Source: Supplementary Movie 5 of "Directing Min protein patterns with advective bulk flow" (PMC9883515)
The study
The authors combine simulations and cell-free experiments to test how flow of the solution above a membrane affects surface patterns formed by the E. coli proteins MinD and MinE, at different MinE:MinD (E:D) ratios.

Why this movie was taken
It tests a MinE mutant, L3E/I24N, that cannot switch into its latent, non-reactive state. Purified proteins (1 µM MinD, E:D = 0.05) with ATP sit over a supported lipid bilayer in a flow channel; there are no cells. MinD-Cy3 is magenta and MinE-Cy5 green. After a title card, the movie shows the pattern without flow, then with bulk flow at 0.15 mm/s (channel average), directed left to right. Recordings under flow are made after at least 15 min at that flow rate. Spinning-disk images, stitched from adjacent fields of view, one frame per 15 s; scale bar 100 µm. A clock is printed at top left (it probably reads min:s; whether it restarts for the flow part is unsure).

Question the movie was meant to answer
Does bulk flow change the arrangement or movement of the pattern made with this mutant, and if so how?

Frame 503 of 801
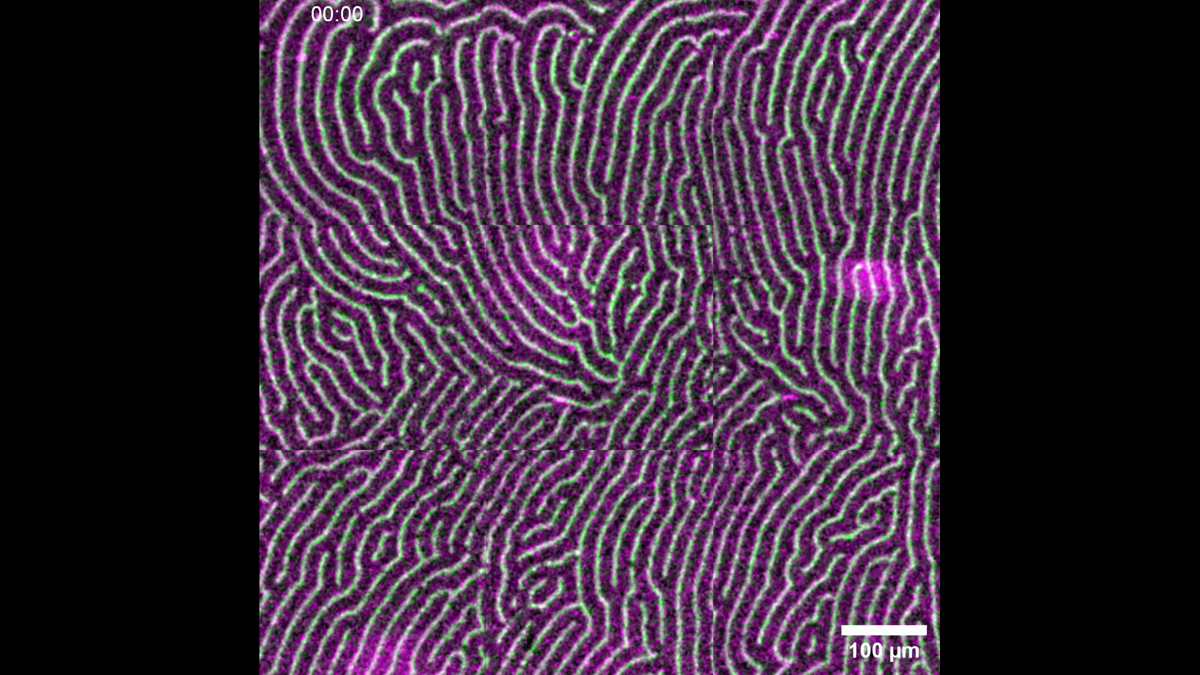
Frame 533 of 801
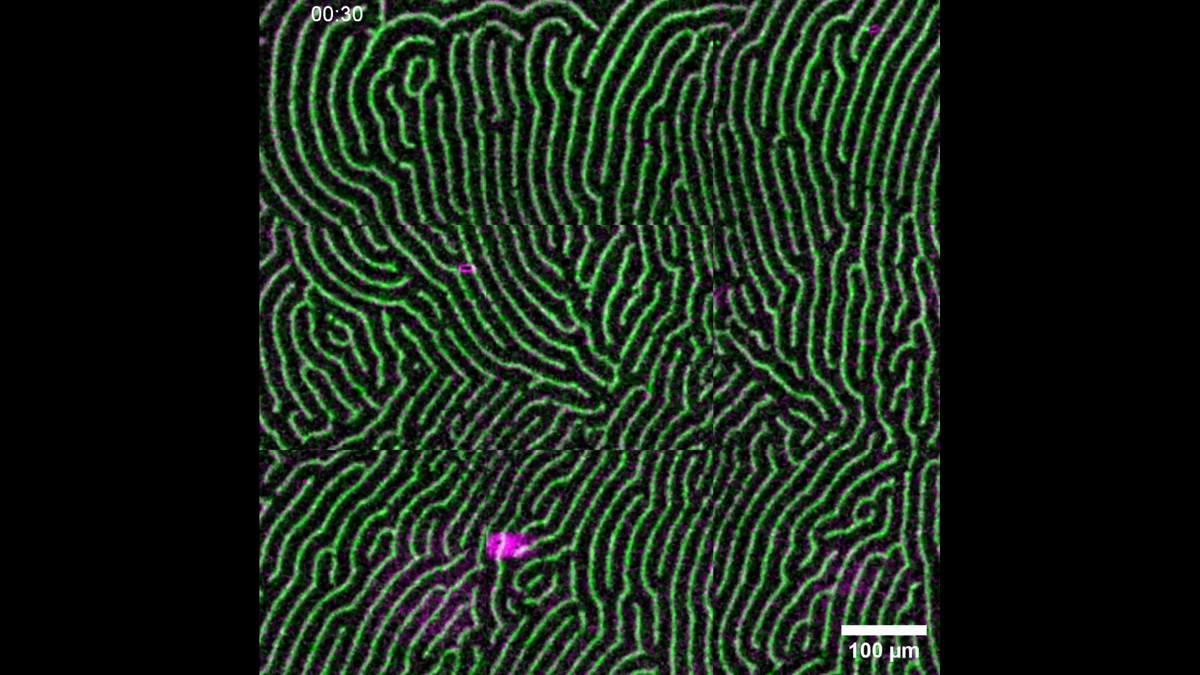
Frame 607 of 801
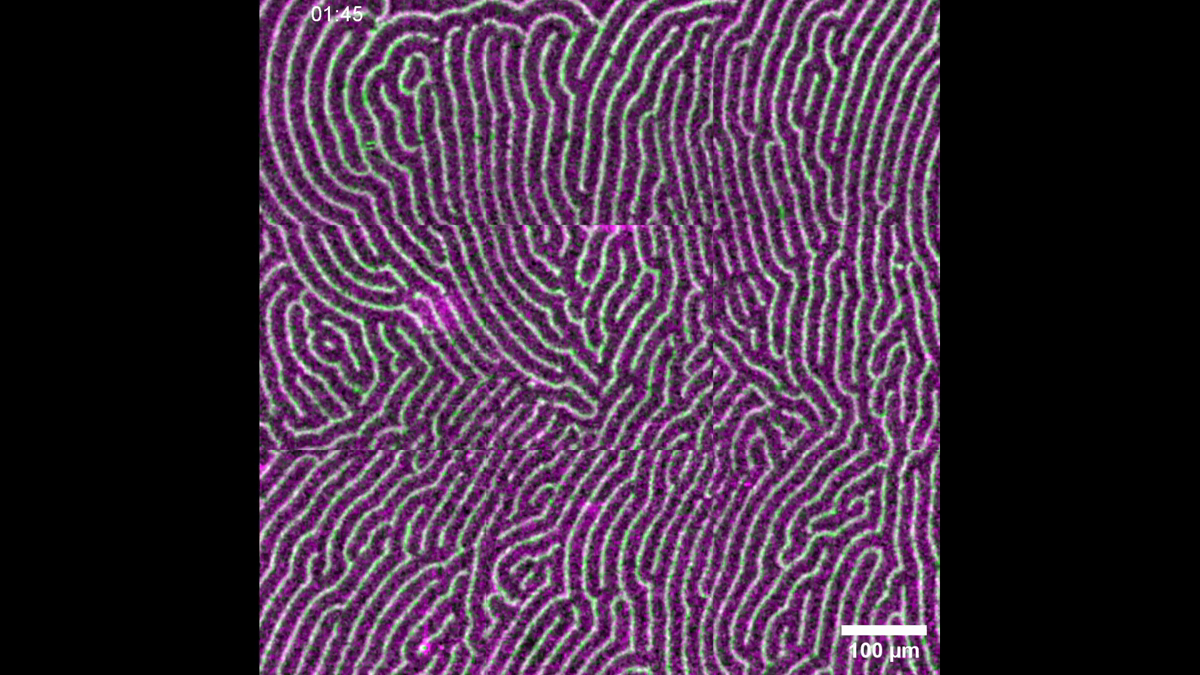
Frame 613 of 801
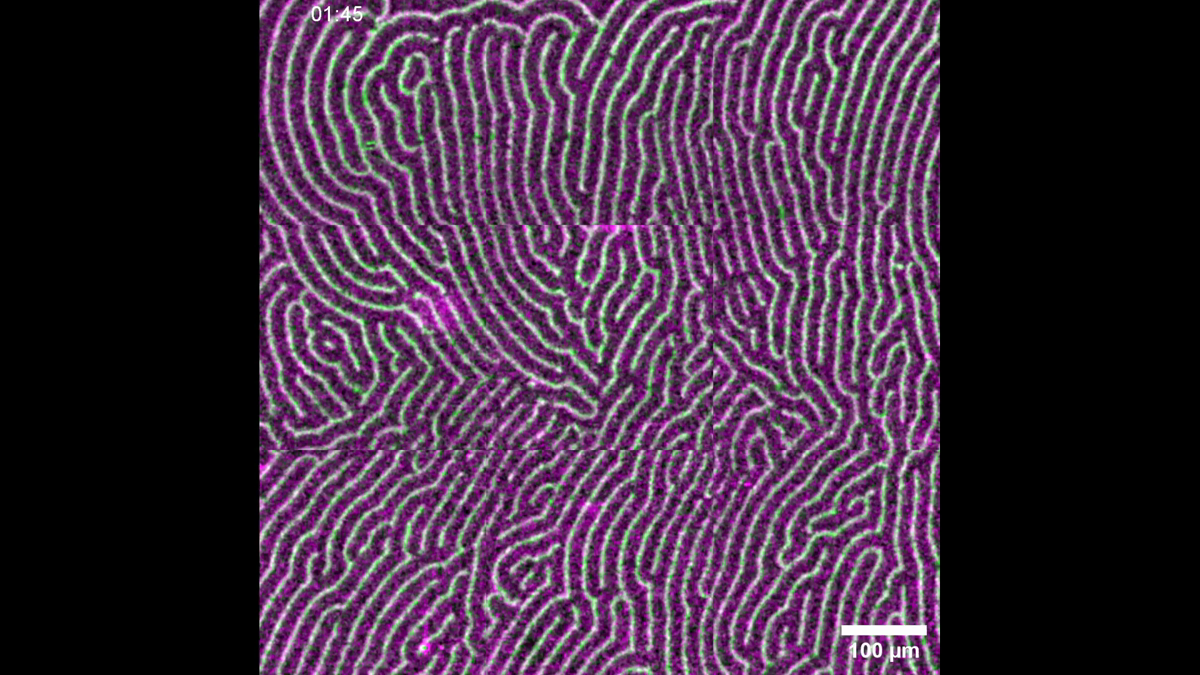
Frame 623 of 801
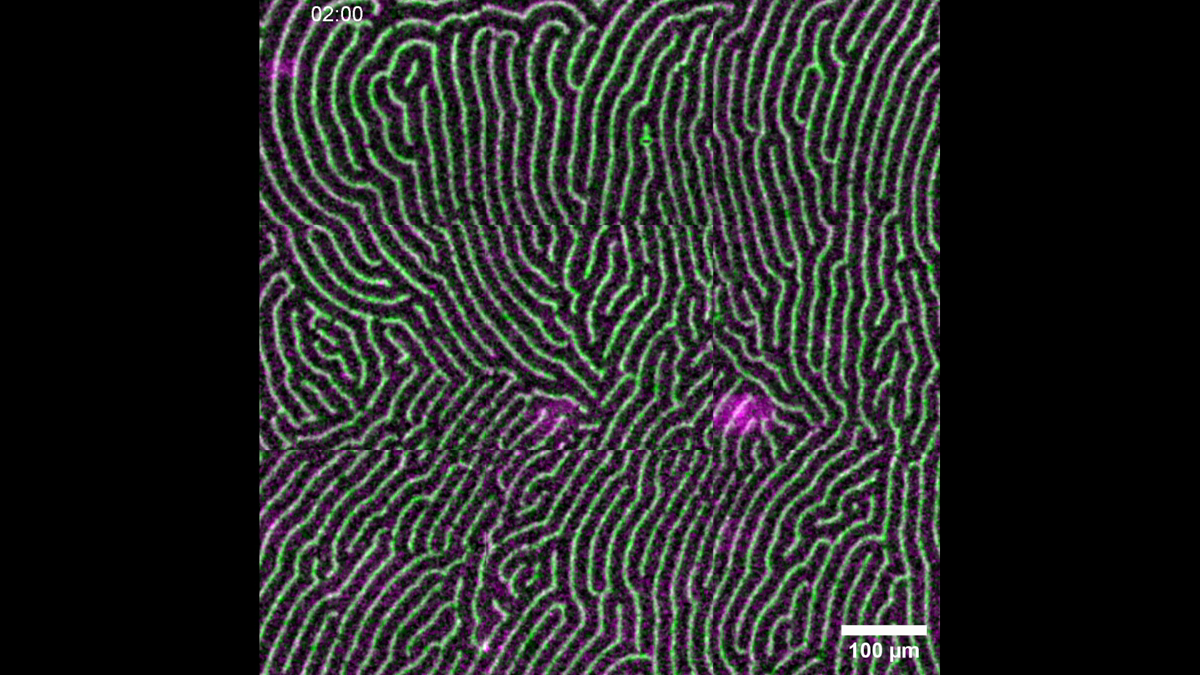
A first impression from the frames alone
MinE sits on the downstream side of MinD under flow, so if waves travel downstream, switch-locked MinE leads MinD. Seen: without flow the MinE edge faces the spiral cores and points in many directions. Under flow the MinE peak lies about 1 µm downstream of MinD in almost every band. Two readings conflict. If MinE marks the rear, as in usual Min waves, waves run upstream at about 0.9 µm/s. The smaller 15 s step (0.35 of a spacing) instead favours downstream travel at about 0.5 µm/s. As I recall the study's conclusions, downstream travel is also expected at low E:D and for models without MinE switching. Downstream travel would invert the normal wave profile, putting MinE at the leading edge. Inference: without a latent state, MinE released from one band could be carried forward and rebind the next MinD at once, whereas MinD must first exchange nucleotide. A technical alternative is a delay between channels: for waves moving downstream at 0.5 µm/s, recording MinE about 2 s after MinD would give a similar offset.

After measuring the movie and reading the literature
Slow imaging probably made Min waves look reversed
In the one recording with flow, the MinE edge of nearly every band does face downstream, but this probably means ordinary waves running against the flow with MinE at the rear, because one image every 15 seconds was too slow to show direction, as the authors have since acknowledged for these mutant data.

Which way these waves run cannot be seen directly at 15 s per image. The only sub-frame test I could build, phase jumps between tiles imaged at different moments, did not separate the directions (15.08 v 15.13). What follows on direction is inference.

The observation holds. Min waves normally carry MinE at the rear. In the one mutant recording under flow, MinE lies on the downstream side in 7,144 of 7,256 patches raw. Part of that is channel misregistration, since a +1.0 px shift also appears without flow. Removing a fitted registration error of about 0.4 px leaves 0.72 px (0.85 um), in 6,830 patches and 19 of 19 frame medians; 426 patches go the other way, and tile-by-tile registration is unstable. The offset does not weaken in bands oblique to flow, unlike simple forward carriage of MinE.

The reading that MinE leads is not supported. A step of 0.35 of a spacing downstream is also 0.65 upstream: 0.49 um/s with MinE in front, or 0.91 um/s and a 23 s period with MinE behind. In wild type at E:D=2, where steps are small enough to follow, MinE is behind the wave in 23,472 of 23,607 patches over 4 of 4 segments. In the mutant without flow, MinE faces the core in 1,226 of 1,246 patches around 4 of 4 spirals, as expected if they send waves outward. In wild type at E:D=10, which the paper reports as upstream (Fig. S17), MinE is on the downstream side and changes image side on reversal. That movie's steps are themselves near half a cycle, with MinE ahead of the apparent step in up to a third of patches, so it supports polarity but not direction.

The paper originally plotted this mutant as downstream (Fig. 2C, S27), as did a 6 s control (S31), the main evidence against me. The 2024 Addendum (text read) withdraws all three: at 1 frame/s the mutant moves one wavelength in roughly 20 s, close to 23 s and far from 43 s. Its text does not say that this recording ran upstream, and I could not view its kymographs.

Seen: the offset, its sign and the ambiguous step. Untested: direction, channel delay, and any mechanism. The probable aliasing is already in print. What remains is modest: band polarity as a frame-rate-independent cue, which in this single recording points upstream.

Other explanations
1. Downstream travel with MinE truly leading (first reader): about 8%. For: the smaller step; original Fig. 2C, S27, S31. Against: Addendum withdraws these; MinE trails in well-sampled downstream wild-type waves, 4 of 4 movie 4 segments (different protein and E:D); simulated downstream waves have MinDE at the rear (Fig. S8); no weakening of the offset in oblique bands.

2. Delay between channels with downstream travel: about 5%. At 0.42 px/s, 0.72 px needs at least 1.7 s, more if MinE truly trails. Channel order and delay were not found in the passages read; exposure 400 ms. Not excluded by this movie.

3. Pure misregistration: about 2%. About 0.4 px of the raw offset, not the remaining 0.72 px, although tile-level registration fits are unstable.

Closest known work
PMC11297173 (Addendum 2024; opened, text only): same mutant and concentrations at 1 frame/s; attributes the mutant velocity data to undersampling and says downstream-only travel is not supported. Left as new: MinE/MinD polarity as a direction read-out, and its pointing upstream in the original recording. PMC9883515 (source paper; opened): same recording, read as downstream; cites Vecchiarelli et al. for upstream travel under fast flow. PMC3854456 and PMC5473585 (not opened; search hits only): Min wave model and MinE mutants in vitro; no flow in the titles or openings seen.

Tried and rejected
Tile-seam phase jumps as a sub-15 s clock: jumps are clear, but the joint fit does not discriminate (downstream 15.08, upstream 15.13). One hand-read seam gave mixed agreement with upstream. Wave-profile skewness under flow was too weak to use. Global channel correlation mixes registration with uneven spiral direction, so an angle-balanced fit replaced it. The registration fit within movie 3 flow segments (1.4-1.9 px, changing sign on reversal) is an effect of ambiguous step direction, not optics. Five literature searches found no other paper on this mutant under flow.

